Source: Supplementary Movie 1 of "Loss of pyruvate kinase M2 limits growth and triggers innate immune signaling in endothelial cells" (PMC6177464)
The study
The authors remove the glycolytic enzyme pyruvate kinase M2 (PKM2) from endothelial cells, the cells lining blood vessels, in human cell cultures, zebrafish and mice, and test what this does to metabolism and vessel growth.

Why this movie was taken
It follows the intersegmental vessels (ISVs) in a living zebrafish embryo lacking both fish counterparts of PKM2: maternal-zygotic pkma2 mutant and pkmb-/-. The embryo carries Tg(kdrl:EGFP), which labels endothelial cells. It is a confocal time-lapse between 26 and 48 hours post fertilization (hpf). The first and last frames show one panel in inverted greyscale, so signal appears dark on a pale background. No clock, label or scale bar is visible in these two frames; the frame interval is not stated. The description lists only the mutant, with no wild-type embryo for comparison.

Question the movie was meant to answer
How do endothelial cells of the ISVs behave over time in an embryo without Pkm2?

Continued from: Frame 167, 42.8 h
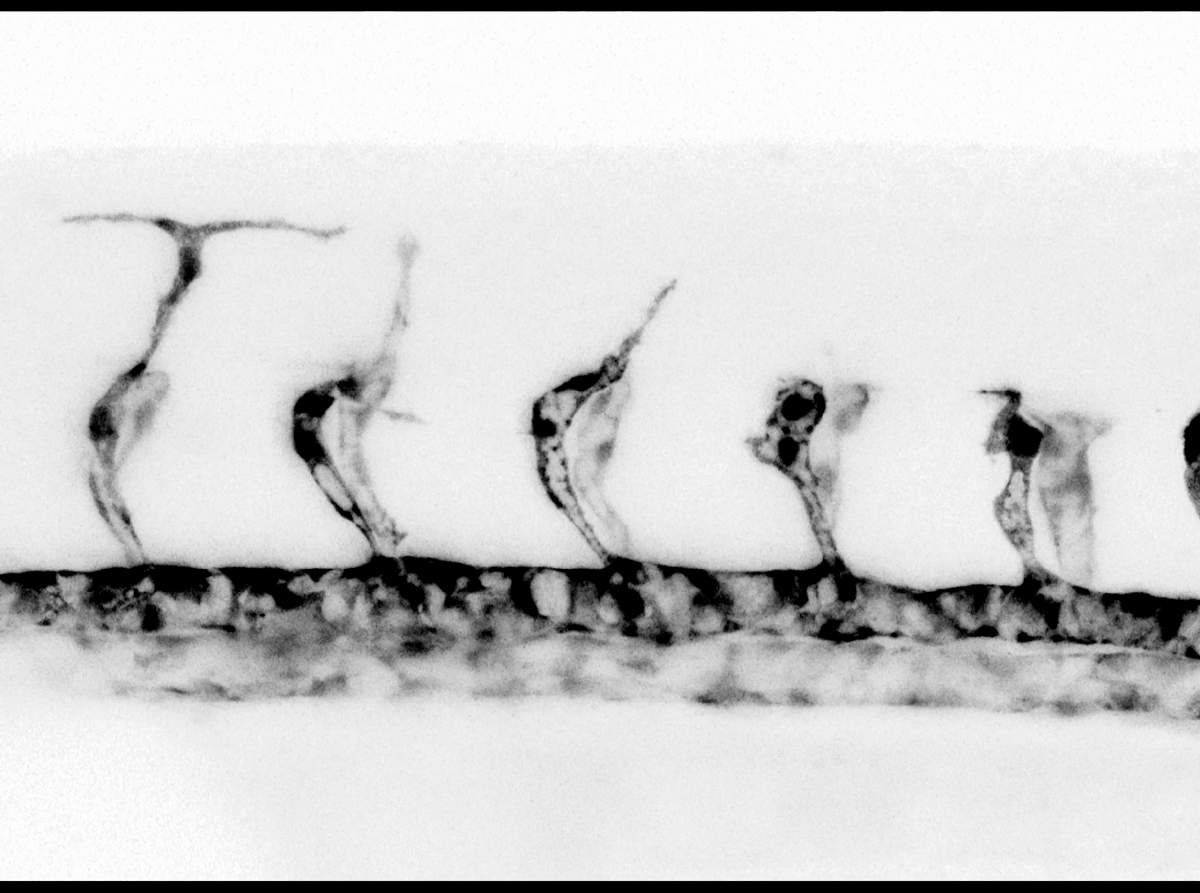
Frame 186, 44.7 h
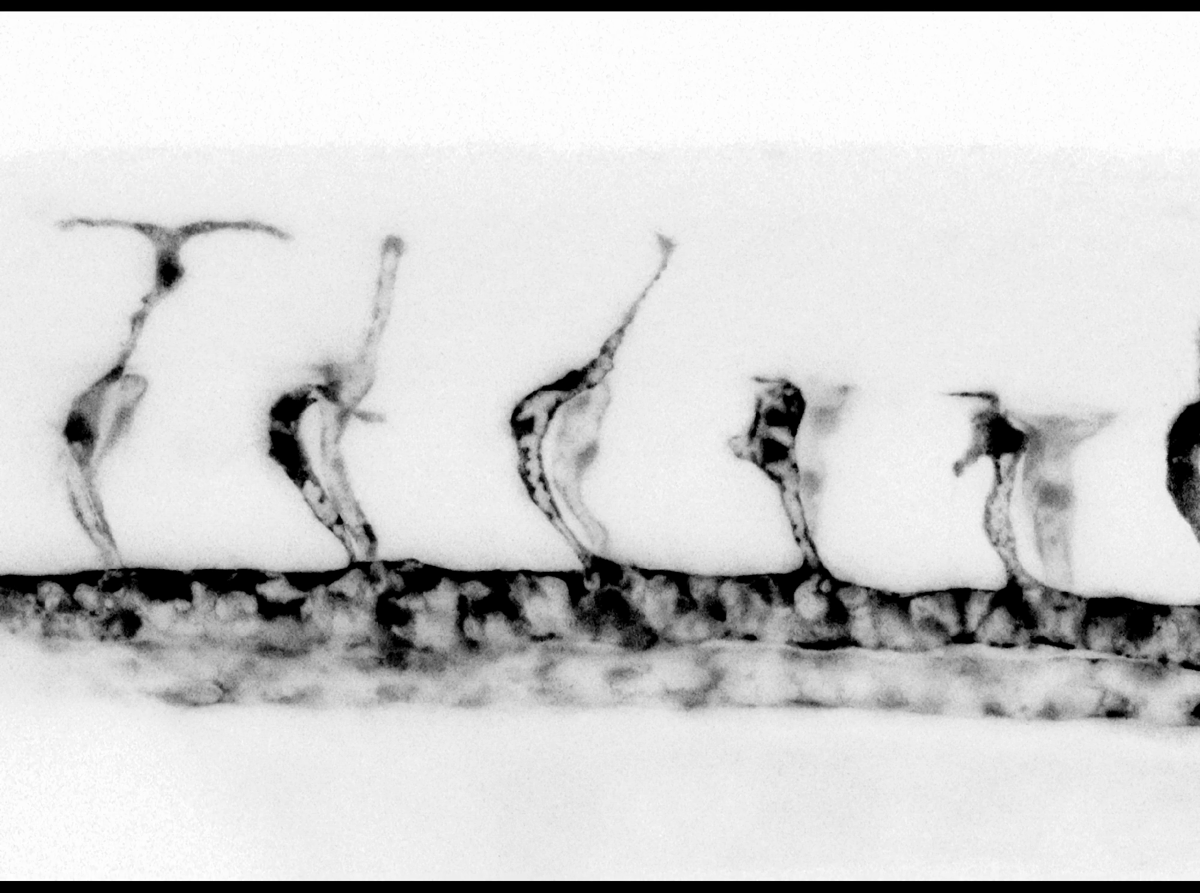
The fourth sprout's endothelial cell becomes the most active climber. Its dorsal process lengthens by roughly half, in bursts around 43.1-43.4 h and 44.1-44.4 h, until its small flared tip reaches the height of the third pair's faint cell. Without Pkm2, rapid protrusion is therefore still possible this late, but its cell body stays near the presumed myoseptum.

DLAV joining moves no closer: the leader withdraws its arm toward the third pair by about a quarter from 43.8 h, perhaps because no contact stabilised it. The faint cell gains no height, but its process gains a paler core, an early lumen or a pocket.

The near-side third sprout's spindle compartment stays open to 43.7 h, narrows, and is closed by dense cytoplasm at about 44.1 h. A new compartment then opens nearer the aorta by about 44.3 h and ends as beads. Collapse within minutes and reopening from the aortic end fit a pressure-driven pocket that the cell cannot hold open. A long pale channel still follows the fourth's lower stalk. Lumen formation there remains probable but unstable. The fifth and short sprouts mostly reshuffle pockets, though the short one adds a lower side process.

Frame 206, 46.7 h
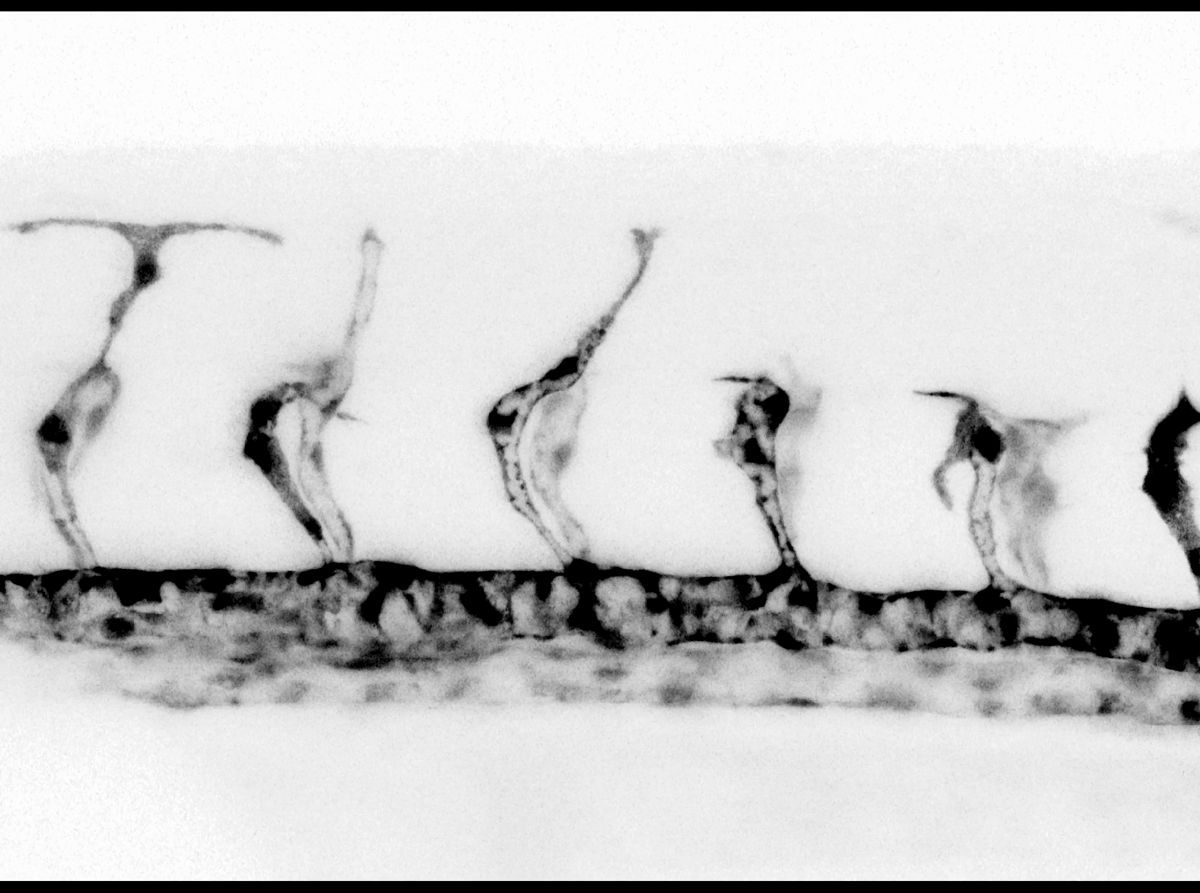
The fourth sprout's endothelial cell now begins to move its body after its protrusion. Dense GFP-rich cytoplasm advances from the bend at the presumed myoseptum into the dorsal process, which thickens along its lower half while the tip climbs slightly and opens into a small fork. This repeats the leader's earlier sequence, so without Pkm2 the protrude-then-translocate programme seems intact but slow. The leader re-extends both arms, widening its span by about a fifth, yet still does not touch the third pair's faint cell; no DLAV forms.

The third pair's partners now diverge. The near-side sprout's lower compartment reopens around 45.2 h, then dense cytoplasm fills that stalk almost to the aorta by about 45.9 h. The faint climber instead keeps a pale core between two walls along most of its process, so a lumen probably lasts better there.

Further along the trunk, the sprout beyond the short one withdraws a dorsal process, mostly by 45.7 h, and the short sprout grows a downward hook between about 45.0 and 45.7 h, away from the roof. Its stalk pockets partly give way to a paler channel by 46.4 h. The fifth stays vacuolated, so stress vacuolation remains possible.

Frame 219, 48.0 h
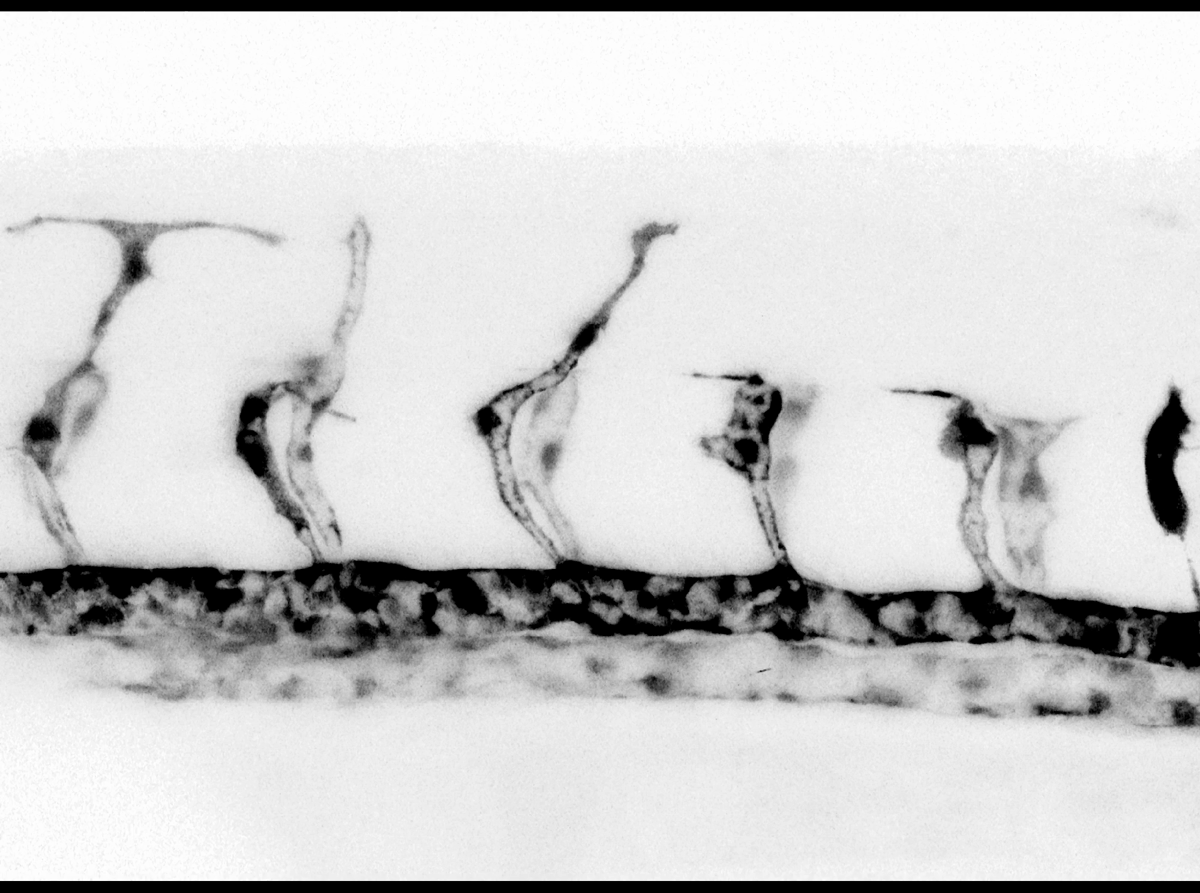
The fourth sprout's endothelial cell completes a further step of its climb, and a lumen probably extends behind it. Its dense, GFP-rich mass leaves the bend near the presumed myoseptum and moves up the dorsal process, steadily after about 47.1 h. In its wake a pale channel opens around the bend and by 48 h runs almost continuously from near the aorta to just below the mass. Pockets joining into a channel that follows the cell favour lumen formation over stress vacuolation here, though flow cannot be seen. The tip's fork becomes a short sideways arm, pointing away from the leader.

The short sprout withdraws its downward hook by about 47.8 h, while pale compartments widen in its stalk. The cell beyond it compacts into a smooth spindle above a thin stalk, perhaps translocating or rounding before division.

The leader and the third pair's faint cell still don't touch. Without Pkm2, sprouting, turning and probable lumen formation persist, but at 48 h no DLAV has formed and some cells remain at the presumed myoseptum. Slow advance fits the mutation, but needs wild-type comparison.

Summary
Endothelial cells sprout from the dorsal aorta, climb each somite boundary, turn along the roof of the trunk, join into the DLAV and open a lumen. Without Pkm2, these cells had sprouted by 26.0 h, but most then stayed for hours at the presumed horizontal myoseptum, still protruding and changing shape. One leader extended a dorsal process by 28.7 h, moved its GFP-rich mass up it and formed a T by 33.1 h. It lengthened its arms through 38.4 h and found no partner. The third pair's faint cell climbed between 38.4 and 39.9 h. The fourth followed at 41.7-44.4 h, and its dense mass followed from about 46 h. The aorta inflated abruptly at 28.6 h, probably under blood pressure, and within minutes GFP-excluding pockets opened at sprout bases and spread dorsally. Pockets fused into channels and broke up again, until a nearly continuous channel trailed the fourth cell at 48.0 h. This is probably lumen formation, though stress vacuolation isn't excluded. No DLAV formed in view by 48.0 h.

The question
The movie answers the question partly. In this embryo, ISV endothelial cells without Pkm2 sprout, extend protrusions, move their bodies dorsally, turn and probably begin lumens, but they advance late and unevenly. The frames at 33.1 and 38.4 h show one T-shaped leader above stalled neighbours. Those at 44.7 and 48.0 h show two further climbers, cells still at the presumed myoseptum, and no DLAV. Wild-type tip cells start joining at around 30 h (PMC11550478), so delay is likely. With no wild-type control, replicates or nuclear marker, the movie can't attribute this to Pkm2 loss, exclude imaging stress, or separate slow migration from reduced division. Anaesthesia during imaging matters too: in svep1 mutants, DLAV gaps depended on the tricaine dose (PMC8977097).

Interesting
In the second, third and fourth pairs, only one partner climbed past the presumed myoseptum while the other stayed there. Limited cell supply or competition between partners could explain this, but with three pairs chance is plausible (low confidence). Nuclear-reporter imaging of both flanks in mutants and siblings, with and without Notch inhibition, would test it.

GFP-excluding pockets spread through several sprouts right after the aorta inflated, starting near it, then repeatedly fused and collapsed. I am confident of the order and reversibility, moderately so that pressure drives them as inverse blebs (PMC7603353), and unsure whether Pkm2 loss makes them less stable. Slowing the heart should stop them if pressure is the cause; an apical membrane marker with dye in the blood would separate lumens from vacuoles, and reduced-exposure imaging would test light stress.

The leader kept its sideways arms from about 33 to 48 h without a partner, although they shortened and regrew. Protrusion may need less Pkm2 than cell-body translocation or proliferation (moderate confidence in the behaviour, low in the cause). Mosaic transplants and endothelial PKM2 rescue, with ATP and cell-cycle reporters, could test this.

